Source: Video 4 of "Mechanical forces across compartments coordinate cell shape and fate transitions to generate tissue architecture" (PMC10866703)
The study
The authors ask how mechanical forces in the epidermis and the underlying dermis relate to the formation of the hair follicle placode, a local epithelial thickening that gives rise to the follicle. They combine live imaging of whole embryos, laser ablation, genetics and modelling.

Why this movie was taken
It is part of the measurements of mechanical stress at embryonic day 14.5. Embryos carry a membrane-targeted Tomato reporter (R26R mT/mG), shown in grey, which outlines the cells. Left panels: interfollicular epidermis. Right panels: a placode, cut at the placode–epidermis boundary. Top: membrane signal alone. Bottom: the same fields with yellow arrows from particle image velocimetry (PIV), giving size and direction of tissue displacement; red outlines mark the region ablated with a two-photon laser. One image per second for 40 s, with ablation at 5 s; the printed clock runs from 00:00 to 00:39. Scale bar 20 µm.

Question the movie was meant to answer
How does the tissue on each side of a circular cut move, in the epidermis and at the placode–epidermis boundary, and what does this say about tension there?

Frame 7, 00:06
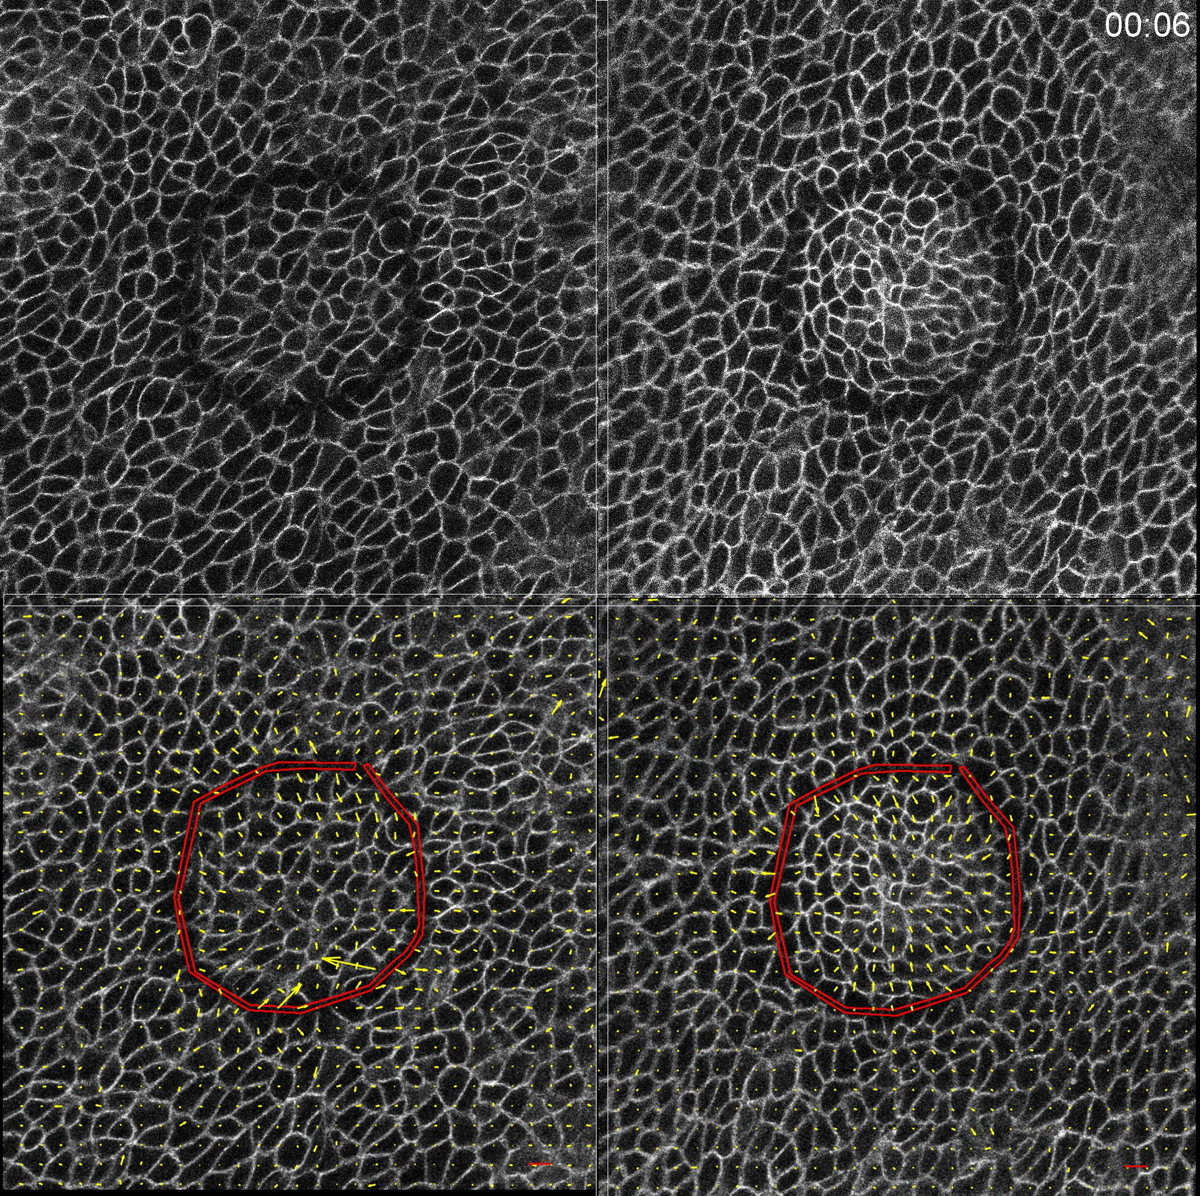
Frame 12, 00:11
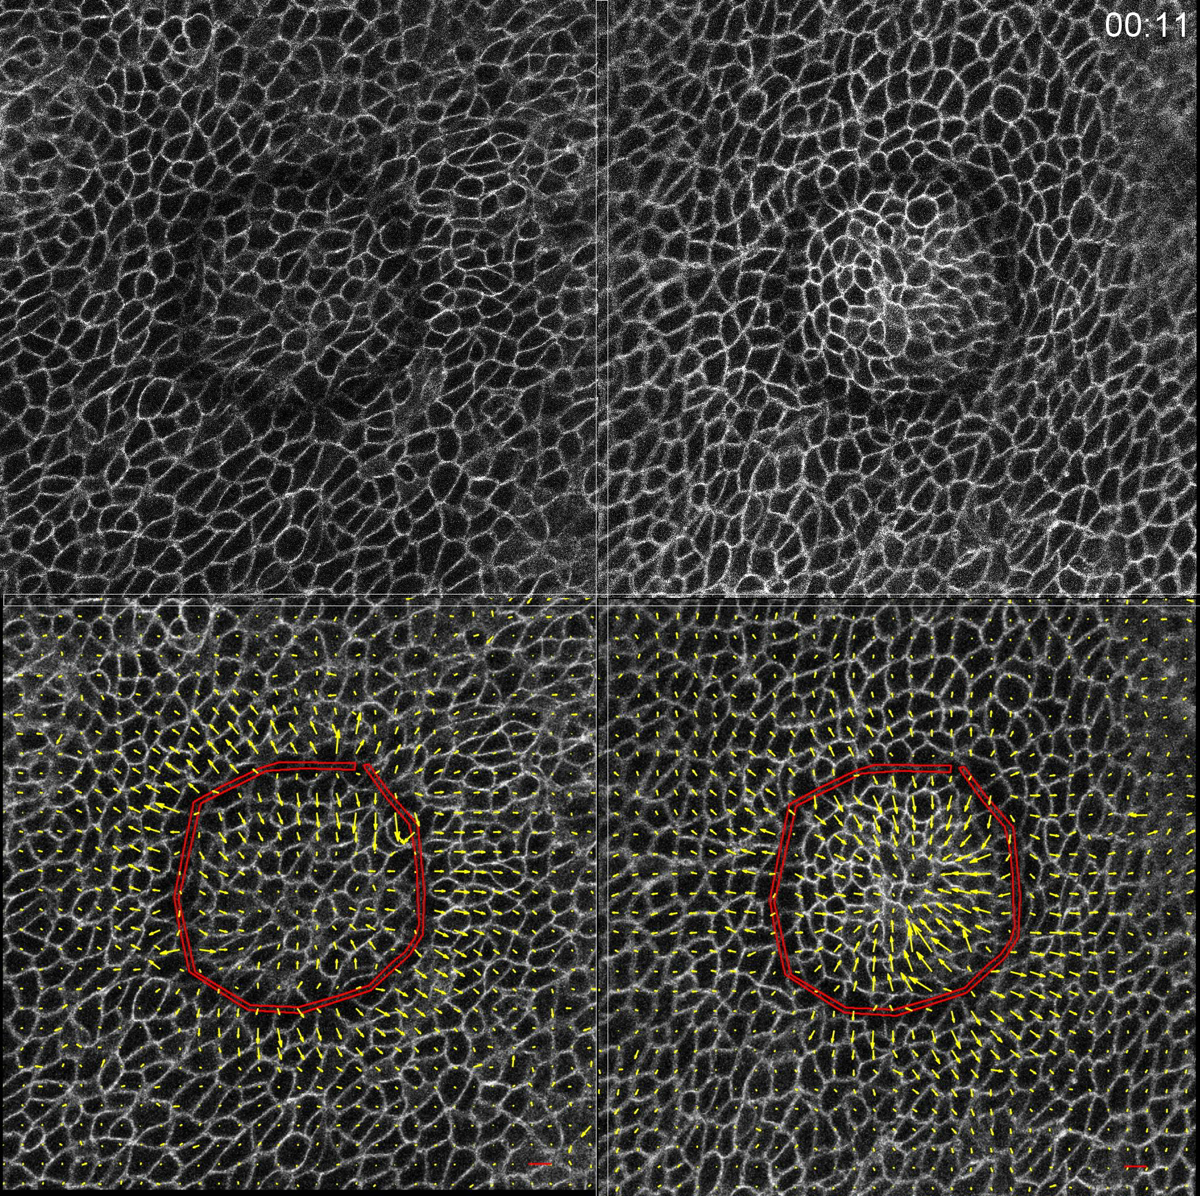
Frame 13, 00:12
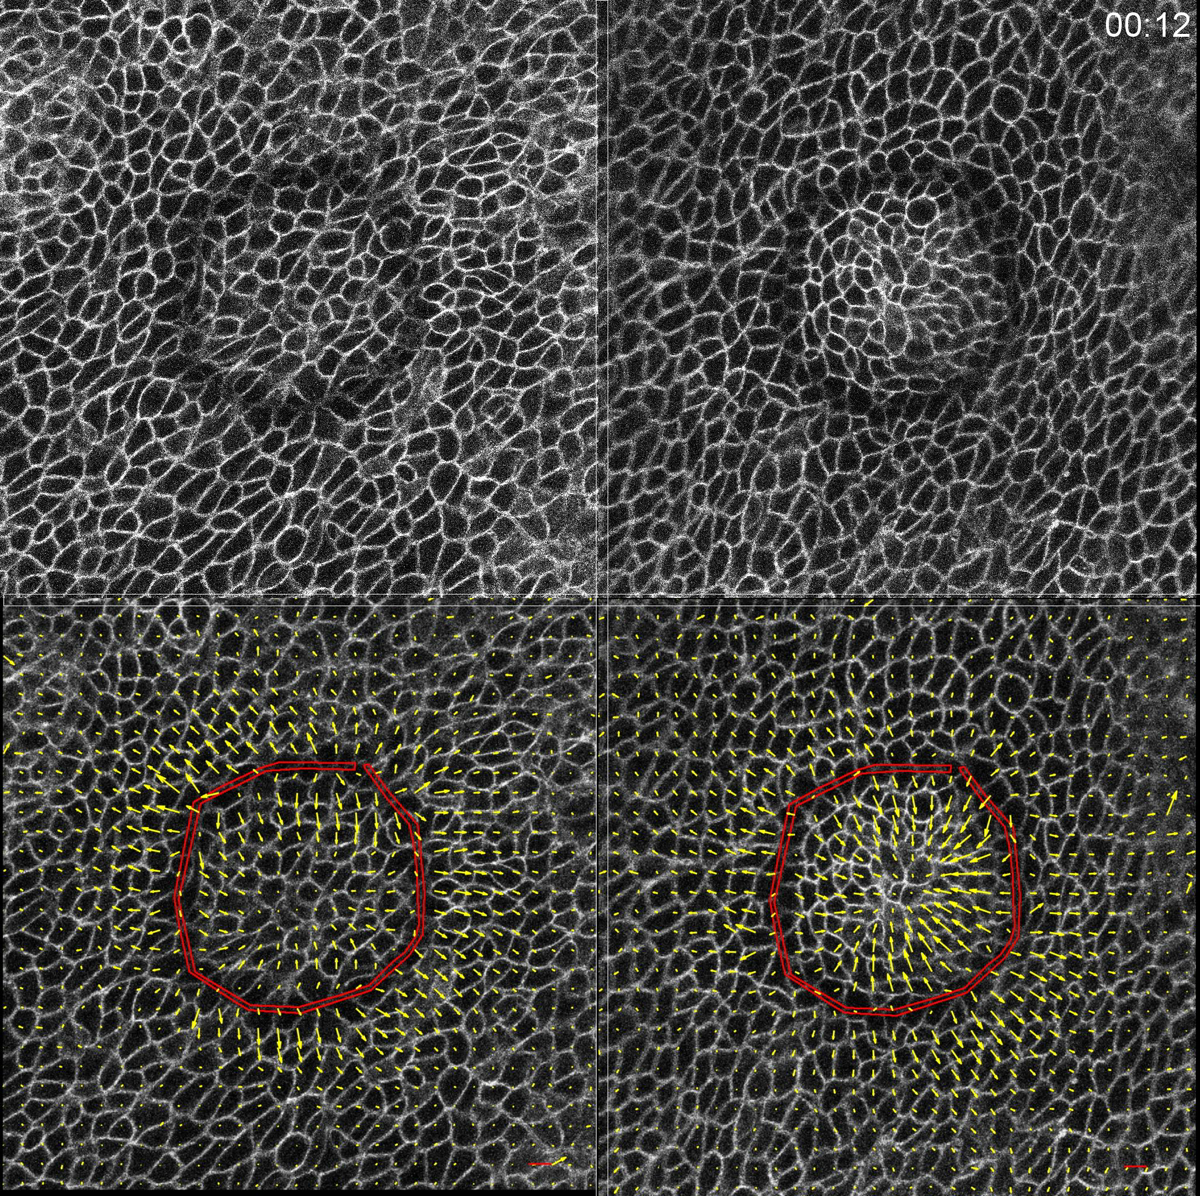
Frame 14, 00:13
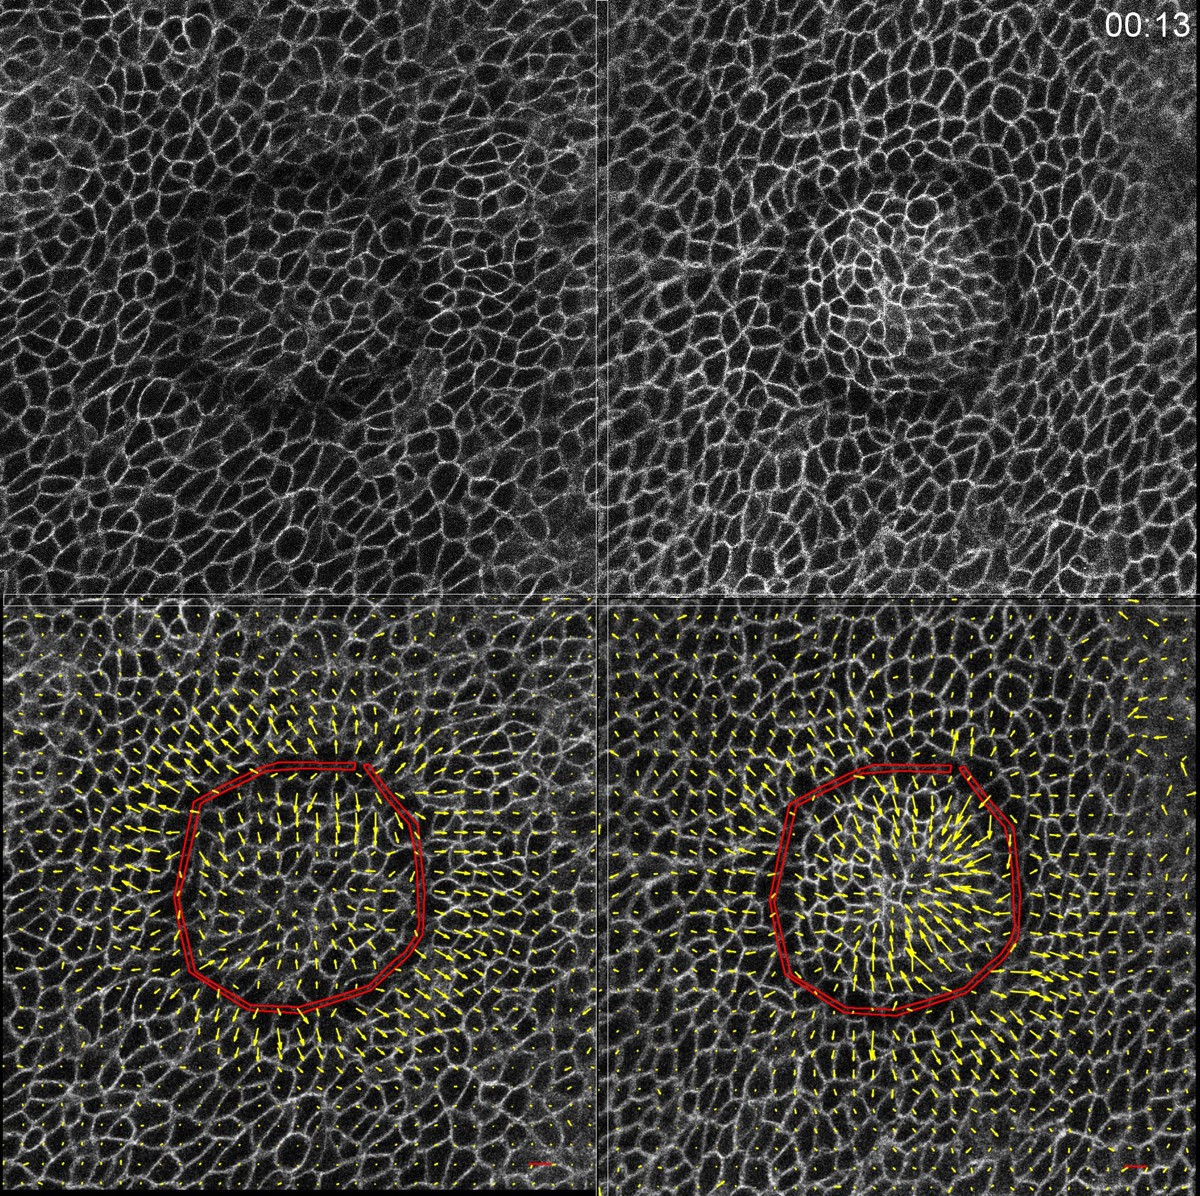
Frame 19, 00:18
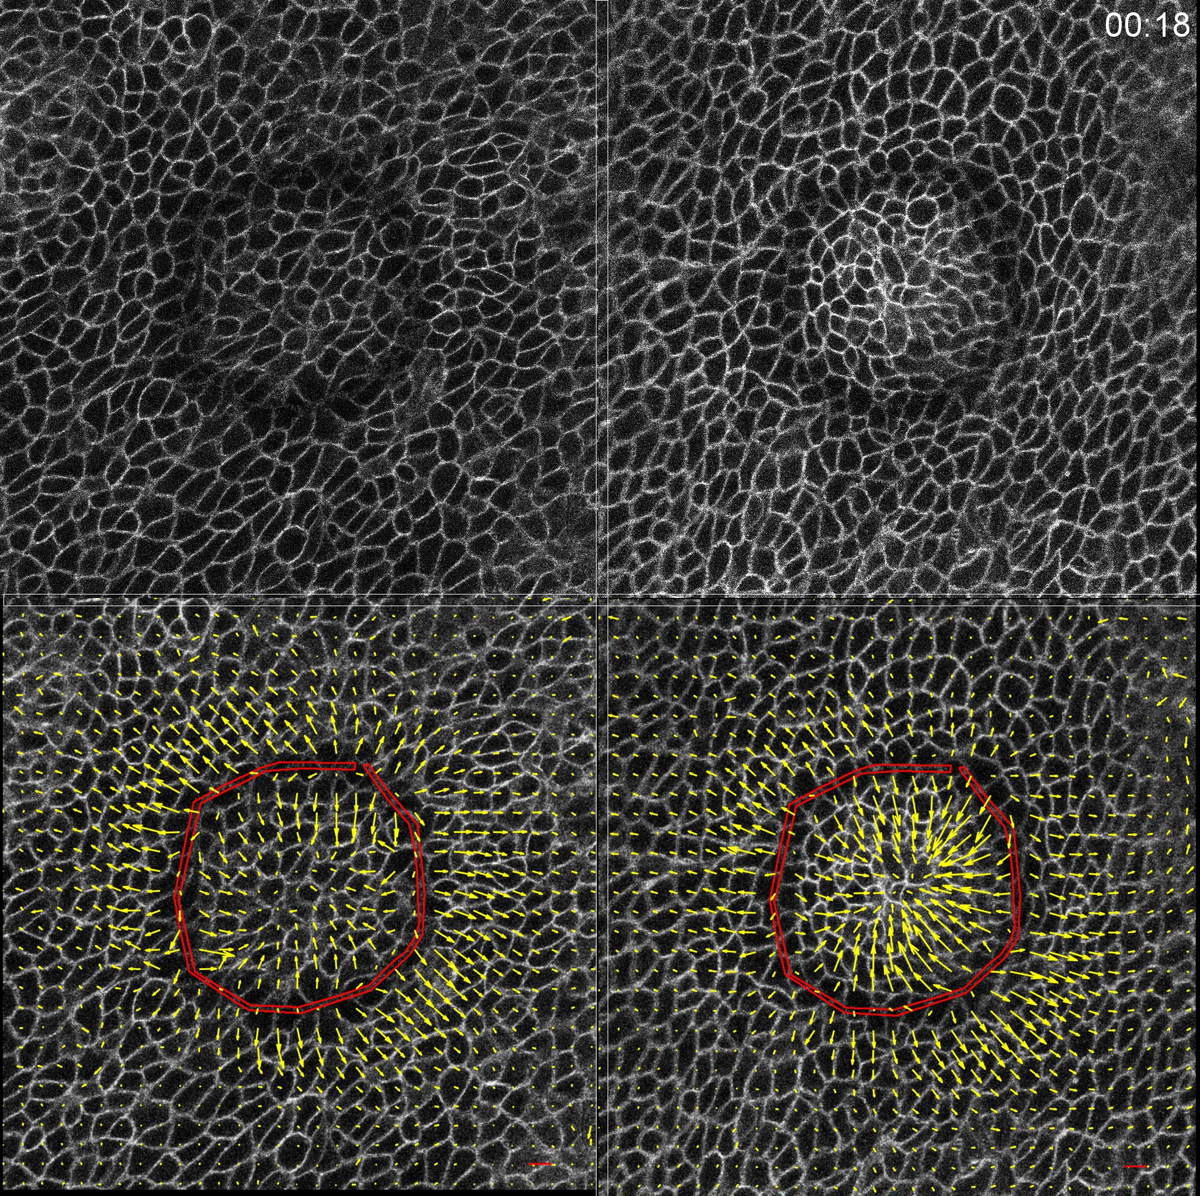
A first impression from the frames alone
The freed placode deforms through its depth, while the freed epidermal patch relaxes mainly at its edge. Seen: placode cells well inside the cut move inward, in a pattern that persists to the end, while the middle of the epidermal patch hardly moves. Surrounding tissue retracts by a similar amount around both cuts. Established: in a sheet attached to a substrate, the depth over which a free edge relaxes depends on in-plane stiffness relative to anchorage. Inference: the placode has a longer relaxation length, through weaker basal anchorage, a more compliant dermis beneath, or stronger lateral coupling. Softness alone, with unchanged anchorage, would shorten that length, so the depth of convergence favours altered anchorage or coupling over simple softening.

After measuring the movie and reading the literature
Cut-out placode shrinks to its core
In the one pair filmed, a follicle-forming patch cut free by laser in embryonic mouse skin shrank right to its middle (about 8% in area), while one equal patch of ordinary skin shrank less (about 3%) and mostly near its rim, although the tissue just outside sprang back equally around both; why is untested.

The tests that would name a cause are missing: one optical plane cannot show doming, cell height and anchorage are unmeasured, and there is one placode and one epidermal patch. The only side test available, small cuts inside a placode, went against a longer relaxation length (28 vs 36 µm).

A disc cut free should shrink evenly if it can slide, and mainly at its rim if tied to what lies beneath. What is seen in this pair is clear. The cuts are the same size and tissue just outside recoils equally, 0.96 and 0.99 µm. At 6-12 µm from the centre the epidermis moves 0.09 µm inward and the placode 0.31 µm. The core loses 3.0% and 8.0% of its area, starting at the cut. The placode moves further inward than epidermis in 12 of 12 directions. Both profiles, imposed on both image textures, were recovered, so tracking bias is not the reason. The epidermal middle moves little, but not zero.

The difference in amplitude is firmer than the difference in shape. The ratio of middle to edge displacement is larger in the placode in 10 of 12 directions about the cut centre, but only 8 of 12 about the convergence centres. The top half of the placode fits a 13-µm length, like epidermis. As a whole the placode is indistinguishable from uniform shrinkage, bounded above about 26 µm, against 13 µm in epidermis.

The mechanism is inference. Taller cells could loosen the tie between the imaged plane and the base with adhesion unchanged. Tilted membranes moving through the plane probably contribute: strain is strongest where cells are cut obliquely, and the placode image changes more than in-plane strain explains. The inner fits are similar at one second and part later, and epidermis around the placode also fits somewhat longer, neither of which points to placode anchorage alone.

The source paper reports equal summed recoil and plots a pooled placode profile from seven mice, nearly linear inside. Read by eye and normalised, it lies between this movie's placode and epidermis, so this placode may be a strong example. No epidermal profile is plotted, and I found no discussion of depth. The softer basement membrane beneath placodes is compatible with loose support but was not tied to the cuts. Circular-cut theory from fly tissue is the nearest kind.

The next step is to plot the authors' existing epidermal profiles beside Extended Data Fig. 2e, then take z-stacks around a cut.

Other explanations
1. Out-of-plane motion (doming, sinking, refocus) making tilted membranes slide inward: about 30% as main cause, probably contributes. For: extra decorrelation; strain strongest in oblique region; a bowl gives a linear profile. Against: flatter left half still -6.2% vs -4.0%; starts with the cut, not with drift. Untestable in one plane.
2. Sample-to-sample variation or unequal cut depth: about 17%. For: one of each; the pooled placode curve, normalised, lies between this movie's two fields, and its inner/outer peak ratio (about 0.39/0.51 = 0.76, read by eye) is nearer this epidermis (0.63/0.96 = 0.66) than this placode (1.02/0.99 = 1.03). Against: equal outer recoil; 12 of 12 sectors.
3. Weaker anchorage proper, or stronger lateral coupling (first reader): about 10%. For: longer fitted length; softer basement membrane. Against: the fit cannot separate these from thickness, creep or tilt; Movie 5 contrary; ordinary epidermis around the placode also fits longer.
4. PIV, drift, bleaching artefact: under 2%.
5. Ongoing spontaneous contraction: under 1%. Pre-cut strain near zero; uncut E14.5 divergence is about 0.01 per min vs about 0.14 per min here.

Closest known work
Nearest: PMC10866703 (source, opened). Same: this pair and the pooled placode profile. Left as new: the matched epidermal profile, the shape comparison, and the core strains of 3% vs 8% (n=1 each).
PMC8133777 (opened at passages): circular cuts in fly wing disc read by elastic-sheet theory; shrinkage of the freed piece gives stress over stiffness. Differs: 7-µm cuts, no basal springs in the passages read, no placode.
PMC10843330 (opened at passages): same elliptical method and a two-timescale response in fly pupal wing; no flat-versus-placode comparison.
PMC11961693 (opened at passages): local loss of integrin adhesion starts basal folding in fly wing disc; related idea, different evidence and organism.
PMC7263567 (listing only, not opened): integrins and basal actomyosin in fly follicle cells, with laser ablation.

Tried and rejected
- Lateral drift: linear while strain saturates.
- PIV smoothing or texture bias: imposed profiles recovered.
- Off-centre cut: affine strain is centre-independent; 11 of 12 sectors hold about the convergence centres, but the shape ratio drops to 8 of 12.
- Display jump in epidermal frame 13: strain smooth through it.
- Longer decay inside the placode in Movie 5: not found; early placode fits poor (R2 0.26-0.34).
- A precise placode length: only a bound; the half-disc fits range from 13 µm to the grid limit.
- Pooled Fig. 2e as a clean replication: rejected; it lies between the two fields.

